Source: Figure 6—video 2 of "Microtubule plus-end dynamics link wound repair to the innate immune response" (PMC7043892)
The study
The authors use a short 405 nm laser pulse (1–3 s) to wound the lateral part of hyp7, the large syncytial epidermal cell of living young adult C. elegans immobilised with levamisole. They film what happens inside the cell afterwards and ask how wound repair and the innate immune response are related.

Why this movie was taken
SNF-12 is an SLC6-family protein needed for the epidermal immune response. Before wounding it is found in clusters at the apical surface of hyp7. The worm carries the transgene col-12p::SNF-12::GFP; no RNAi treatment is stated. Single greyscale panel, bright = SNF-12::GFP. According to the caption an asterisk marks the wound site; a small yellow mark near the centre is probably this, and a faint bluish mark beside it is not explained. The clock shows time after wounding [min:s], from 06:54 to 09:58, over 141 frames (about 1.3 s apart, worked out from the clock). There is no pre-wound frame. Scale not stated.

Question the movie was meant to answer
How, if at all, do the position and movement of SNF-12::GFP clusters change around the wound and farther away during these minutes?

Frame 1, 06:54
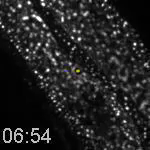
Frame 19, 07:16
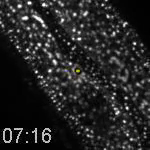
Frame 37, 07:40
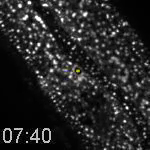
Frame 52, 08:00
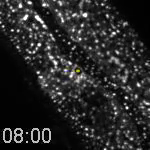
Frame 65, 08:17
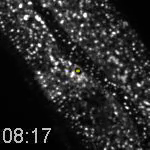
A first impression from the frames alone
SNF-12 clusters creep slowly into the wound and build a local rim, without long fast runs. Seen: only fine haze lies at the wound at 06:54. Neighbouring clusters move inward in small steps, a partial rim forms by about 07:40, and a dense collar remains at 09:58. Movement weakens with distance, while small puncta in the dark strip beside the wound stay put, so whole-worm drift is unlikely. Inference: a slow, distance-graded convergence that starts or continues seven minutes after injury looks more like cortical or membrane flow than individual motor runs. Steps shorter than the frame interval or cluster size could hide transport. Gathering an immune-signalling membrane protein at the damage could couple repair to signalling.

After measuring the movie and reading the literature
Immune-protein clusters creep slowly into a skin wound
In one wounded worm, spots of the immune protein SNF-12 near the wound crept inward over three minutes and piled up beside it; the source paper already reports this, and what pulls them was not tested here.

SNF-12 is a membrane protein that the worm's epidermis needs to switch on its defence genes. In this movie of one wound, filmed about seven to ten minutes after a laser pulse, its clusters do creep inward. What pulls them was not tested here: no supplied movie follows SNF-12 together with actin or a second apical membrane protein, or with actin disrupted. 

Of 63 long tracks on the wounded flank within 35 pixels, 79% ended closer to the wound. Twenty-four moved in by more than two pixels and none moved out by that much. Of 37 tracks on the strip and opposite side at the same range, about half moved in, and one by more than two pixels. Median speed is 1.62 pixels per minute next to the wound and 0.77 a little farther out. Of 619 overlapping false centres, the best reached about half the value at the wound; an unwounded worm shows no convergence. Whole-image drift is at most a quarter of a pixel. Brightness in the wound core doubles, though it was raised from the first frame and an overlaid mark hides part of it. 

Several measurements narrow the claim. Beyond 32 pixels the wounded flank is no faster than the opposite one. The opposite flank also read inward in the middle of the movie. Dense optical flow found inflow, but not its decline with distance. My linking could miss fast runs. 

Is it a flow of the cell surface? Neighbouring clusters near the wound move alike, and the paper's speed for SNF-12, 0.007 micrometres per second, is close to the 0.008 of the closing EB1 ring. Neither proves flow. In other worms, membrane blobs near two wounds and the tubulin mesh in one movie moved under about one nanometre per second beyond two micrometres; tubulin closer in moved at two to three. That leans against a flow carrying everything, but leaves room for a thin apical layer. In the paper, tubulin RNAi reduces recruitment but also cluster number and the actin ring, so it does not identify the force. 

The source paper reports the central result: slow, directed movement toward the wound, with speeds tabulated. Figure 6E already shows radial streaks close to a wound and largely still dots farther away. What remains new is a profile, a null test and a slowing over time in a single wound. The observation is sound but already published; the flow reading is an open idea of modest interest.

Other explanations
1. Apical-layer or cortical flow pulled by the actin ring (about 25% as main force). For: speed near that of EB1 ring closure (0.007 and 0.008 um/s); neighbour velocity correlation near the wound 0.45, 0.32, 0.20 by thirds, against -0.03 to 0.12 elsewhere and 0.00 unwounded. Any radial inflow produces some correlation, so this is weak. Against: most other vesicle markers not recruited; CAAX and tubulin nearly still (below). 
2. Bulk plasma-membrane or microtubule-mesh flow (about 7%). Against: CAAX blobs 2-6 um from 2 of 2 wounds in one movie moved -0.42 to +0.22 nm/s; tubulin in 1 of 1 movie was below 1 nm/s beyond 2 um. Partly for: tubulin within 1-2 um was inward at 2.1-3.2 nm/s from 06:30, and CAAX flow near the wound is about 1 nm/s inward relative to its own far bands. Different worms, an imperfect method, and CAAX blobs may be internal. 
3. Individual fast motor runs as main cause (about 5%). Against: slow kymograph lines; the linking gate makes this a weak test. 
4. Drift, focus or tissue movement (about 4%). Against: still strip/far-side tracks and drift at most 0.25 px. Possible for: the opposite-flank reading and the dark lower area. 
5. Brightening or new clusters without movement (about 5% as sole cause). Against: inward tracks; it may add to the collar.

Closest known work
PMC7043892 (source, opened; passages and figures): nearest by far, with the same movie, convergence and slow speed. Left as new: only a speed-distance profile, a null test and a slowing over time in one wound. 
PMC7855202 (review, opened; passages): worm wound repair and sequential recruitment of ESCRT-III, SYX-2 and EFF-1; no SNF-12 hit in passages returned. 
PMC10010689 (meisosomes, opened; passages): cites PIP2 marker reorganisation after wounding; no SNF-12 movement in passages returned. 
PMC5053806 (not opened, abstract): microtubules in epidermal integrity and repair. 
PMC8509258 (not opened, abstract): actin in single-cell wound repair. 
PMC10238861 (not opened, abstract): cortical flow carrying PAR proteins in the worm zygote, no wound. 
Cortical flow toward frog-oocyte wounds is only remembered; my searches did not return it.

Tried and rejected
Block-matching run timed out and gave nothing. Dense optical flow saw inflow in the main movie but not its gradient, and almost none at 8-14 px, so its low readings in CAAX and tubulin movies are only moderate evidence. Scale from cuticle bands failed: periods 4.7-9.9 px. Distance grading beyond 32 px dropped as a near-flank property, because the opposite flank reads the same. Drift as sole cause rejected. An earlier wording, that no pseudo-centre reached half the wound's value, was slightly wrong: the maximum is 0.218 against 0.433.

